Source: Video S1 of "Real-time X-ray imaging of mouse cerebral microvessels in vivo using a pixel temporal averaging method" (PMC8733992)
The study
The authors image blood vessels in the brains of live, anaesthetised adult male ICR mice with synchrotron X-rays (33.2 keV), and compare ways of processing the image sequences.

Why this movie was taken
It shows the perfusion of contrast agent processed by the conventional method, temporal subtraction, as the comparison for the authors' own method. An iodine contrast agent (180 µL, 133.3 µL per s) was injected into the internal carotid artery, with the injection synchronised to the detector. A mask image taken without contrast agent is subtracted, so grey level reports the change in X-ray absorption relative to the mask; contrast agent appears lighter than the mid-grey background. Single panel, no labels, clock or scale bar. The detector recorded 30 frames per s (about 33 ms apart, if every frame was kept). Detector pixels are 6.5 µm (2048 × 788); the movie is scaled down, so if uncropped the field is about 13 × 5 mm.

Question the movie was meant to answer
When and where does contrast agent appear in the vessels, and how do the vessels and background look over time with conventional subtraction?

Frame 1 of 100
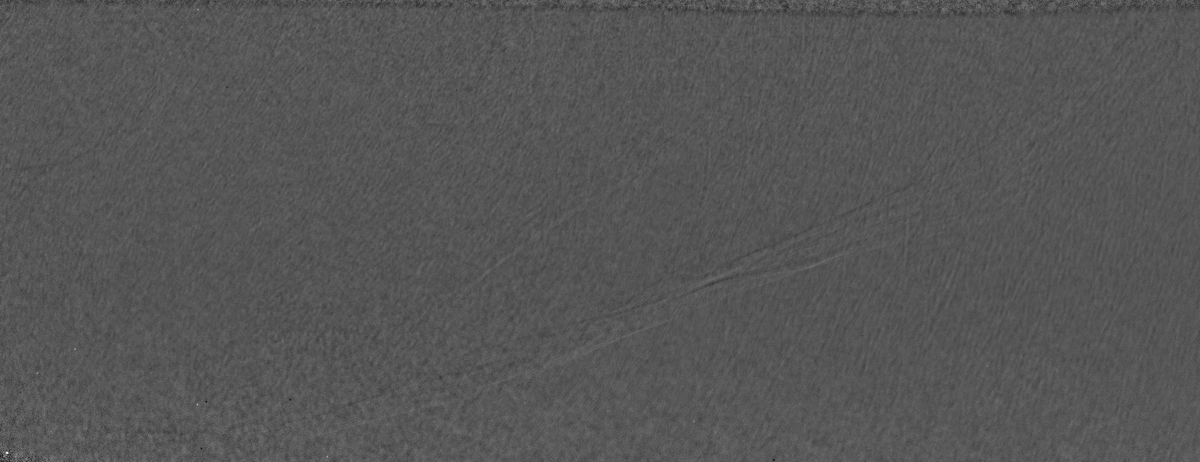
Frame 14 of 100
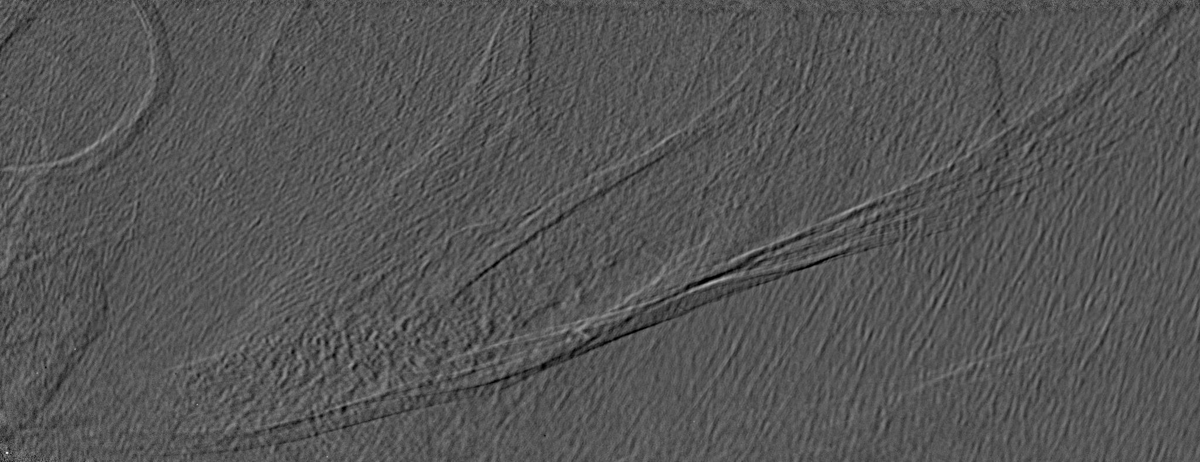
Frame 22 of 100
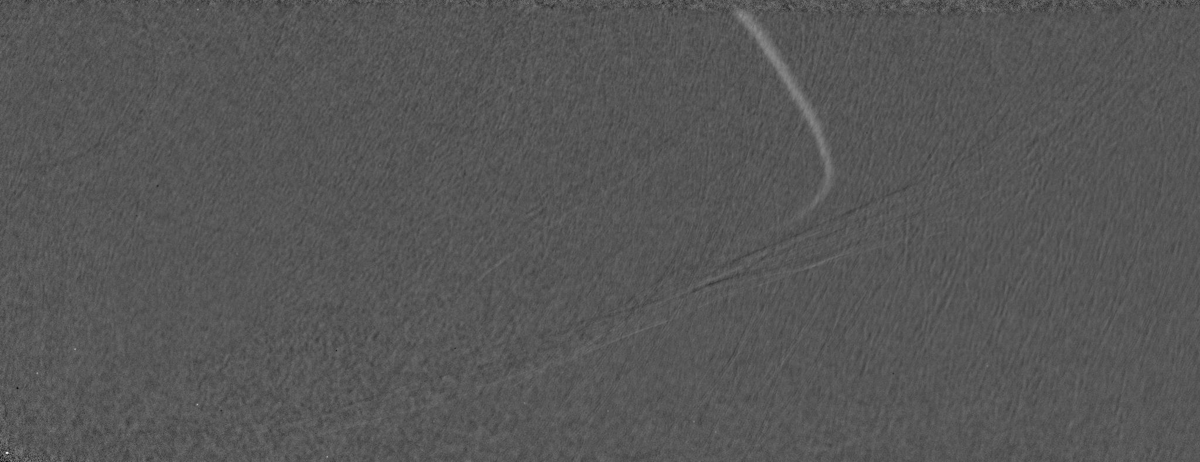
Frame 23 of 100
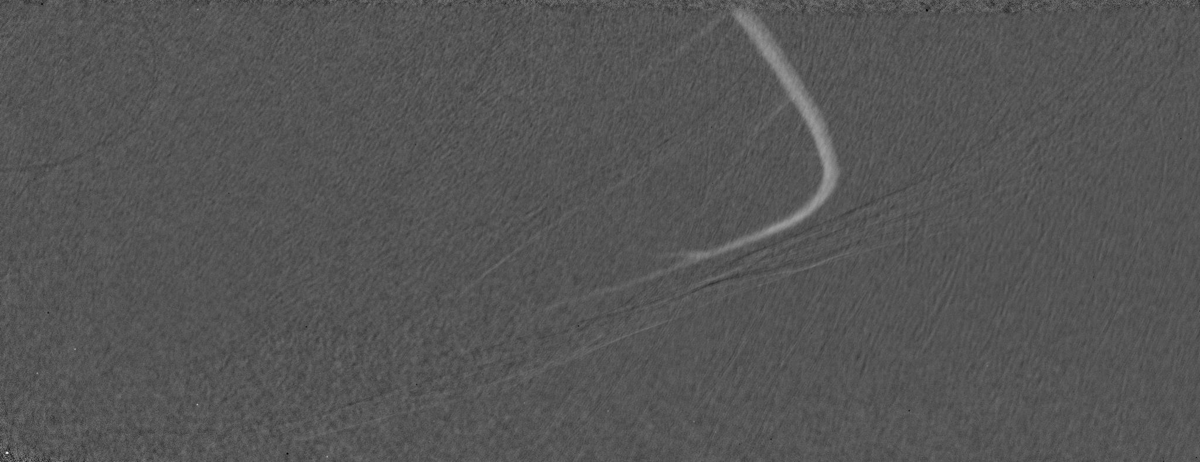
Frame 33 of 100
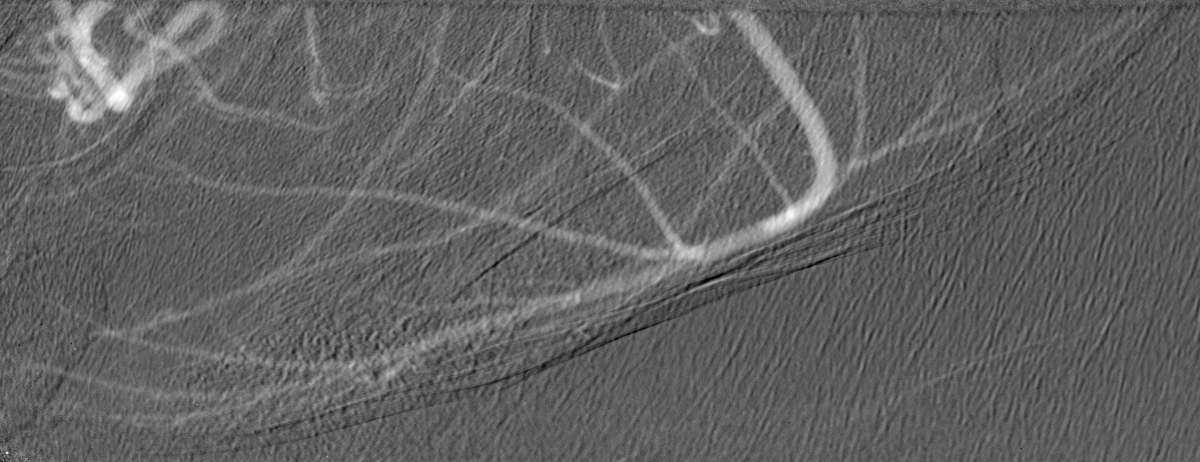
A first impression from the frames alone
Small skull movements seem to keep the same ~0.18 s clock as the iodine pulses, starting before iodine arrives. Between the large breath-like shifts, faint skull edges are visible near frames 1, 6, 22-23, 43-45, 60, 66, 83 and 99-100, and weak or absent near 3, 20, 26, 37, 57, 80 and 97. A period of about 5.5 frames places most of the visible ones close to a multiple of the cycle. The coil bend is densest near 45, 51, 56, 62, 67, 73, 84, 95 and 100, the same period with a lag of roughly a frame. The notes treated the two signals separately. If they share a clock, the heartbeat reading becomes much stronger, heart rate was little changed by the injection, and skull motion could serve as a built-in ECG for gating the subtraction. Only selected frames were viewed and edge strength was judged by eye; frame 85 fits poorly.

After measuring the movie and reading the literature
Skull tremor and dye pulses share one rhythm
In one recording of one mouse, the head shifts by several micrometres every 5.5 frames (about 0.18 s) between breaths, and dye in a coiled artery pulses at nearly the same rate, most likely because the heartbeat drives both, although no heart trace was recorded.

No ECG accompanies this movie, gating was not tried, and the one independent recording tested (S3) did not repeat the rhythm. Within this one animal, the first reader's observation holds.

Subtraction shows edges whenever the head leaves its mask position, so edge strength alone loses direction. I extracted a signed displacement pattern from tissue outside the brain, excluding breaths. One component dominates, is identical in separate halves and matches the skull edges before iodine. Its period is 5.50 frames, R2 0.60, against chance limits of 0.33 and 0.32. In 5 of 6 quiet windows its maximum falls within about 0.6 frame of the fitted beat. Registration of the opacified vessels gives 5.5 frames in 3 of 3 boxes, agreeing with the skull trace at 0.99 in the trunk but only 0.45 in the coil. Excursions are about 7-9 um, against about 47 um for a breath.

Iodine at the V-shaped bend pulses by about a third of its density: 10 of 10 peaks from frame 45 to 95 are 5-6 frames apart. Bend and skull prefer slightly different periods (5.60 and 5.51), but one clock is not rejected (p about 0.09), and the lag stays between 0.7 and 1.2 frames. It may be growing. Peak phase slides along the coil, as expected for slugs carried by flow. That, and the lack of pulses at frames 37-44 when the bend was already dense, argue against a motion artefact.

A clock fitted after iodine predicts head motion in frames 1-20 (r = 0.85; 0.6% of phases as good). Training on frames 1-45 to predict the rest is not significant (16%), and motion during breaths just fails its test. With 11 pre-iodine frames, an unchanged heart rate is not established.

Heartbeat is the best cause (about 0.85), by inference from rate: 327 per min if every frame was kept, against 254 +/- 35 reported under ketamine/xylazine. A pump shaking the animal is not excluded.

S3 shows no such motion. My noise control suggests it would have been visible, but did not reproduce every S3 step. Head motion may depend on how the animal is held (inference); a general built-in ECG is not shown.

The paper names heartbeat and breathing together but analyses one ~19-frame cycle; Figs 3 and 4 were not opened. Cardiac iodine pulsatility is known, and sister work suspected heartbeat in vessel motion. What is left is a measured phase link in one movie.

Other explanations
1. Pump, camera or beam vibration aliased to 5.5 frames, about 0.06: beam drift would not shift tissue, skull and vessels together; a pump shaking the animal is not excluded. 2. Two unrelated clocks (5.50 and 5.60), about 0.05: bootstrap intervals do not overlap but assume independent residuals; the likelihood test does not reject one clock (p about 0.09) and relative drift is about 0.4 frame. 3. Breathing harmonic, about 0.02: 19.8/5.5 = 3.6, not an integer; iodine pulses run through breaths. 4. Iodine pulses produced by coil motion across fixed pixels, about 0.02: breaths shift several times further yet do not dominate the trace; no pulses at frames 37-44; phase slides along the vessel. 5. Chance or selection by eye: rejected by the all-frame scan, two nulls, split regions and registration.

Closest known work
Nearest: PMC7467167 (opened by search terms), same kind of synchrotron movie, pixelwise Fourier analysis, vessel high-frequency motion 'possibly caused by a heartbeat'; no skull/iodine phase comparison in the passages seen. PMC7329977 (opened by search terms): iodine pulsatility in 4D-DSA from contrast mixing with cardiac-driven flow, used for velocity and weaker at higher injection rate; pig liver, no skull motion. PMC13342594 (opened by search terms): ECG-gated synchrotron CT of the mouse head; nasopharynx moves with the heartbeat, while no bulk head displacement was seen between two phases, which goes against head motion being general. PMC9435020 (abstract only): heartbeat-driven head motion in human MRI. PMC10390160 (opened by search terms): heart rates only. Left as new: the measured phase link between head motion and iodine pulses in one movie.

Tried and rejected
Projection on the breath template did not isolate the small motion (nearly orthogonal). Large coil boxes averaged the pulse away (R2 0.06-0.08); small spots chosen from the 5.5-frame map were then used, so their R2 is selected. The trunk top and loop-top spots show no clear 5.5-frame peak. Breath plateaus: best 5.56 frames, R2 0.39, below the 95% limit 0.40. Training on 1-45 to predict 46-100: 16% of phases as good. Quiet-frame lag correlation of skull and bend peaks at only r = 0.62 (lag +1), with -0.78 at lag -2. Vertical motion has no 5.5-frame peak; in the trunk box it peaks at 9.84 frames, R2 0.58. S3: vessel intensity best 4.69 frames without a null; vertical registration peaks near 10 frames above its 95% limit in both boxes; none match 5.5.

